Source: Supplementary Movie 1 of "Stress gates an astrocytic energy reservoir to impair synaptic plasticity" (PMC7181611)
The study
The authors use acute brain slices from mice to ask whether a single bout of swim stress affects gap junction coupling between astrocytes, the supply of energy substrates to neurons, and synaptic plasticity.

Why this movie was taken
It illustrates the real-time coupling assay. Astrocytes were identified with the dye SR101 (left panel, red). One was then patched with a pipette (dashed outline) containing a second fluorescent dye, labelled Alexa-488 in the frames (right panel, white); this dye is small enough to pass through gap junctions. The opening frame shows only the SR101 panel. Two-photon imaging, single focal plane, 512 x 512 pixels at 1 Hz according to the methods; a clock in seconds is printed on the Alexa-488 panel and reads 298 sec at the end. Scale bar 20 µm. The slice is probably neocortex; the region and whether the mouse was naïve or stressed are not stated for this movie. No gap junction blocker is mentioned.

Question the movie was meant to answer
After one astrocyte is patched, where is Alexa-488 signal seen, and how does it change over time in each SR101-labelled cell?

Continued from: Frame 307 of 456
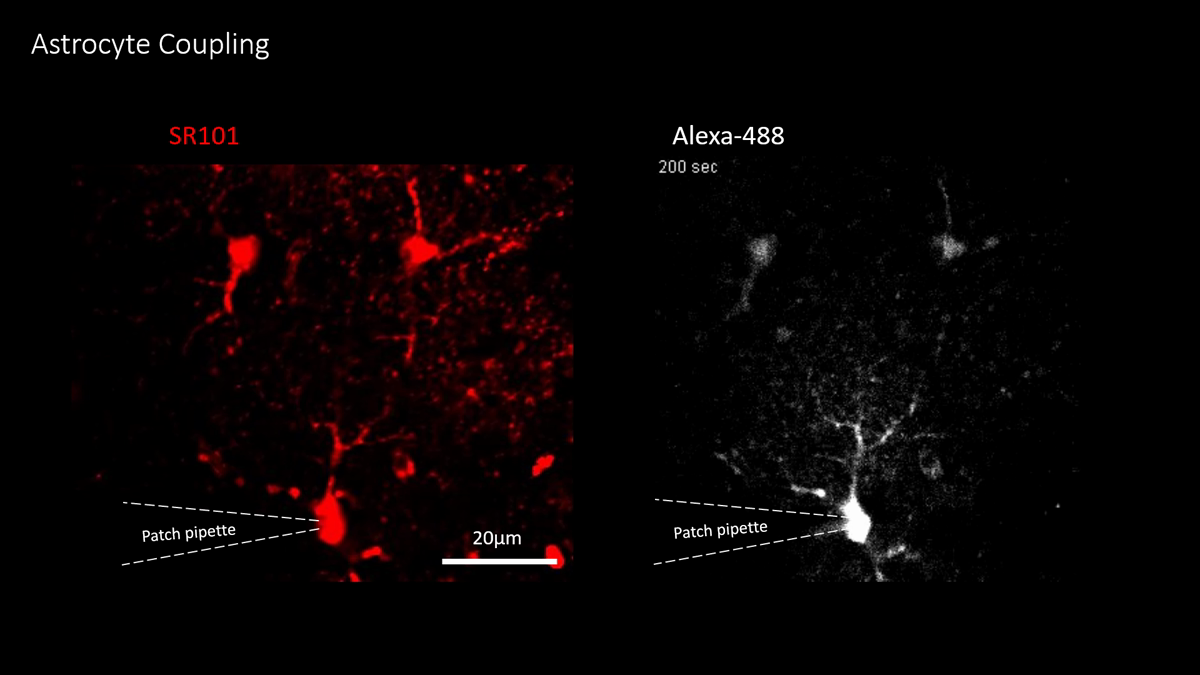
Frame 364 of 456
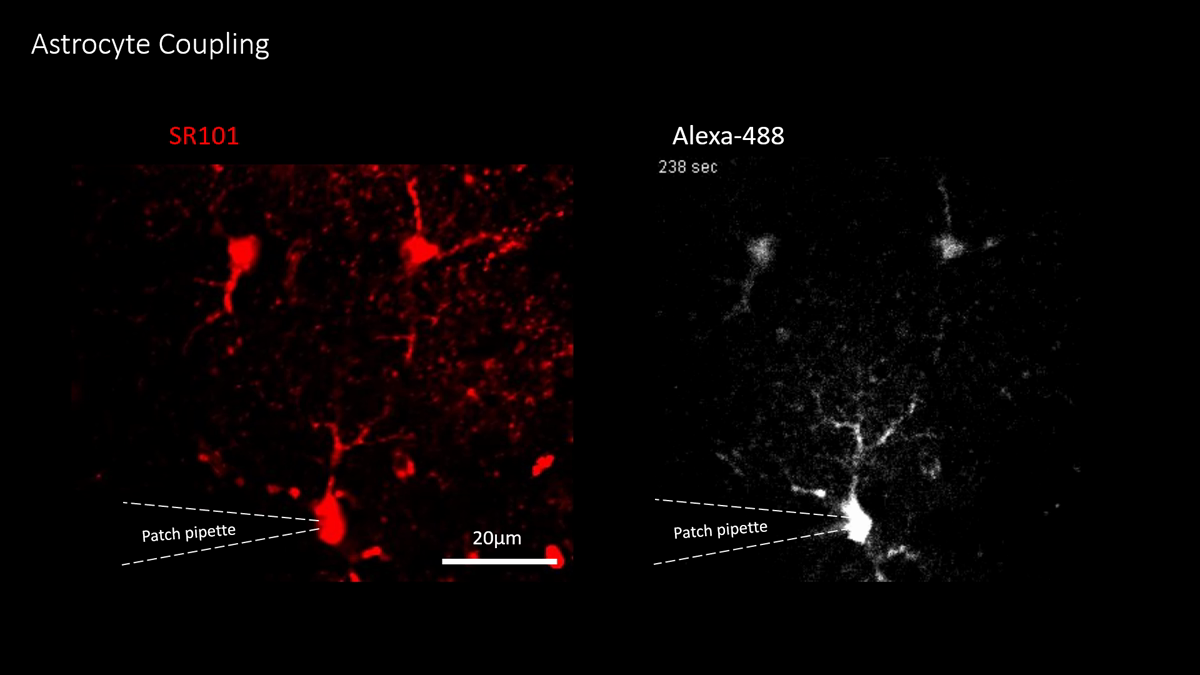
The coupled network has not reached steady state: between 200 and 238 sec the second recipient's soma still brightens by about 15%, and its outward process strengthens with it. The first recipient gains more slowly, by about 9%, while its main process stays constant. The patched cell's branches hold their pattern, the small ring stays outlined, and the brightest SR101 profile beyond it remains dark for Alexa-488.

Dye supply to both cells therefore still exceeds what they lose. The slowing of the first recipient is what onward passage to fine processes and to further astrocytes outside this plane would produce, but bleaching by repeated scanning would look the same. The patched soma is saturated on this display, so the true gap between source and recipients cannot be measured. The SR101 panel is a fixed reference image, so it cannot rule out a small focus drift that favours one recipient over the other.

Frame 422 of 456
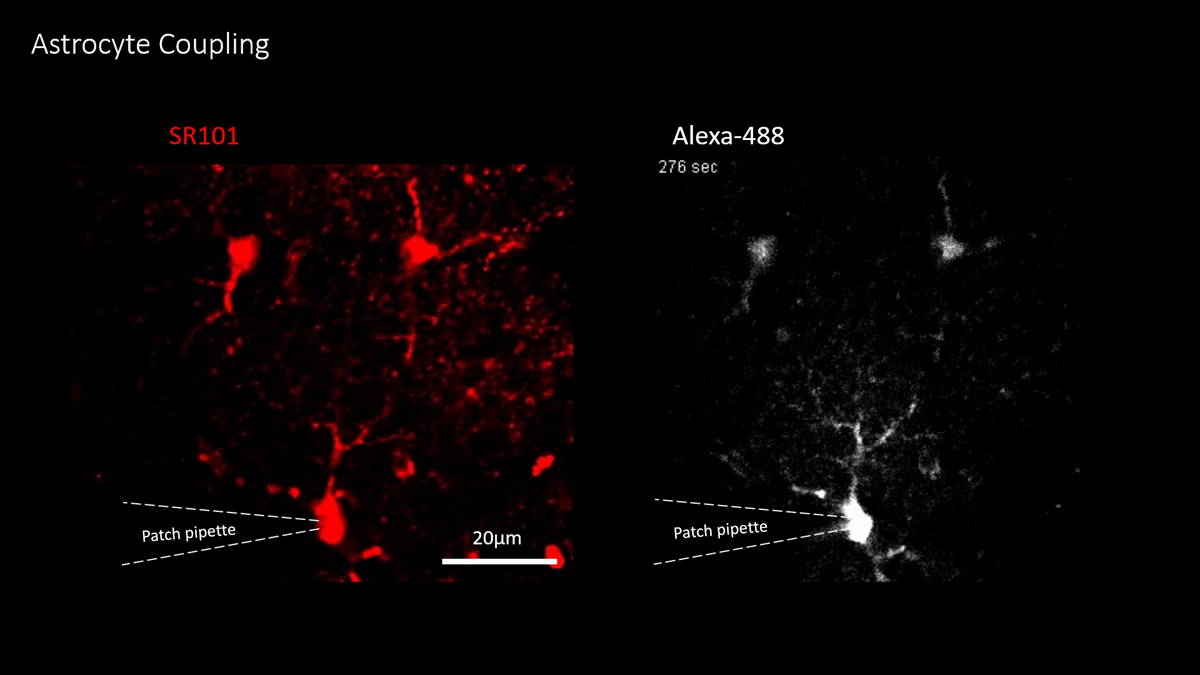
Both distant astrocytes are still gaining Alexa-488 slowly: between 238 and 276 sec the first recipient's soma brightens by about 9% and the second's by about 13%. The steps are too small to see from one moment to the next, but they continue the same trend. The second recipient's outward process strengthens as well, and it is now clearly the brighter of the two cells. Supply through the junctions therefore still exceeds loss in both.

The fine processes change less. The thin process and short cross-branch between the second recipient and the patched cell gain slightly, along the SR101 paths. The patched astrocyte's slender side branch near the ring stays visible but does not brighten; it stands out because the tissue around it keeps fading.

The patched cell's thicker branches and the ring dim slightly while the recipients rise. That contrast could come from bleaching in structures that receive little fresh dye, from a small focus shift, or from a modest fall in supply through the tip. The movie does not separate these.

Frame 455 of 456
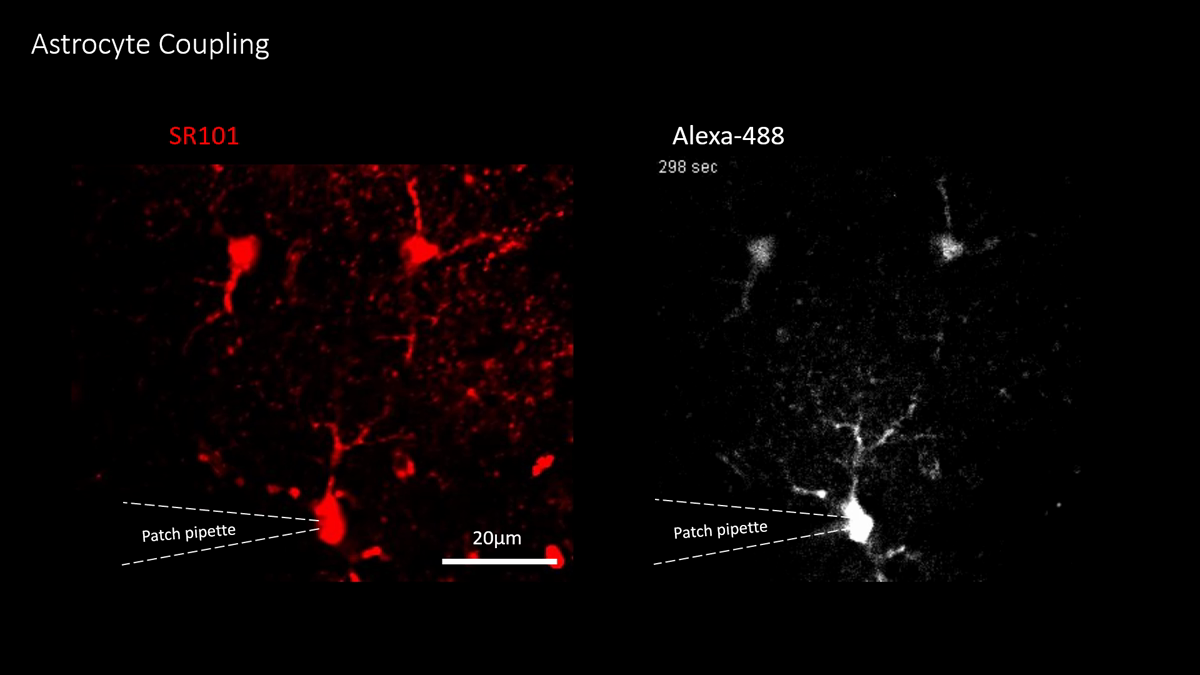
The coupled network ends the recording still filling, though slowly. Between 276 and 298 sec the second recipient's soma continues to creep upward, the first no longer rises clearly beyond flicker, and the patched cell's main branches hold steady, which argues against an abrupt loss of dye supply at the tip. In hippocampal astrocytes a similar Alexa dye needed up to 5 minutes just to equilibrate within one cell's arbour (PMC4173286), so a network short of equilibrium is expected here.

Over the whole movie, Alexa-488 fills the patched soma within seconds, appears as a trace in both distant astrocytes at about 50 sec, becomes clear in each by about 70 to 86 sec, and keeps rising in both with a slowing rate. The second starts slightly behind and ends about 20% brighter. Delayed, cell-shaped and selective filling makes gap junction transfer the best explanation. In the study's companion recording with carbenoxolone, a patched astrocyte fills out its own branches while a nearby SR101-labelled soma stays dark, which supports that reading, although the drug is not specific for gap junctions and one plane cannot show the route or the full extent of the network.

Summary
Astrocytes can share small molecules through gap junctions, in other work mainly connexins 43 and 30. Alexa-488 tests that route from one patched astrocyte; Alexa dyes reportedly do not pass connexin 30 junctions and pass others poorly (PMC7987795), so the spread here probably relies on connexin 43 and may understate coupling. The patched soma is dark through 5 sec, then fills from about 6 to 7 sec, probably when its membrane ruptures into the pipette. Dye enters the main process by 10 to 15 sec and finer branches from about 22 sec. Two SR101-labelled astrocytes, each about 50 µm away, gain a first trace at about 50 sec, roughly 40 sec after break-in, and are clear by about 70 to 86 sec. Their processes follow, while unmatched puncta fade. Neither soma reaches a firm plateau: both keep rising at a slowing rate, and the second, slightly later to start, overtakes the first at about 185 to 190 sec. SR101-positive processes beyond the patched cell's opposite pole and a small ring near it also fill, the ring by about 145 sec. The network probably delivers dye through restrictive junctions and passes some of it onward into fine processes and cells outside the plane.

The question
Alexa-488 appears first in the patched astrocyte, within seconds, and its displayed soma saturates from about 10 sec; its main process levels off by about 40 sec and most branches by about 86 sec (frames 16 to 134). Both distant astrocytes start at about 50 sec (frame 81), the one on the pipette's side leading by a few seconds, and are cell-shaped by 86 sec (frame 134). Each then doubles by 124 sec (frame 191) and rises more slowly to the end (frames 249 to 455). Some bright SR101 profiles stay dark. The movie answers where and when clearly for the three main somata, but only partly for amounts, because the source is saturated, bleaching is possible and only one plane is imaged. Gap junction transfer is the best explanation. The companion movie supports it: in 100 µM carbenoxolone, a patched cell fills but a nearby SR101-labelled soma does not. That is a different slice, and the drug is not specific.

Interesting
1. The two recipients lie equally far from the source and start within a few seconds of each other. The second then lags by about 5 to 15 sec at equal brightness, yet ends about 20% brighter. I am confident of the near-simultaneous start and the crossover, less of their cause: the first may lose dye onward faster, or focus may have shifted (the tissue moves by about 0.4 µm in plane). Volume imaging with paired recordings of junctional conductance would test it.

2. The recipients still gain dye after five minutes, while the patched cell's main process and several fine structures dim slightly. Bleaching, a small focus shift or a modest fall in supply could cause the dimming. I am confident of the continued rise, especially in the second cell, and unsure of the dimming. Sparse scanning, an unsaturated source and a longer recording would separate these.

3. The processes beyond the patched cell's opposite pole begin to fill about as late as the distant somata, although they lie close to the source. They may belong to another coupled cell. The small ring fills earlier and could be endfeet around a capillary; in the carbenoxolone movie a patched cell fills a line beside a vessel-like structure without its neighbour filling, so such a structure need not require transfer between cells. I am confident of the timing, but the identities are guesses. Vessel labelling and a later volume stack would test them.

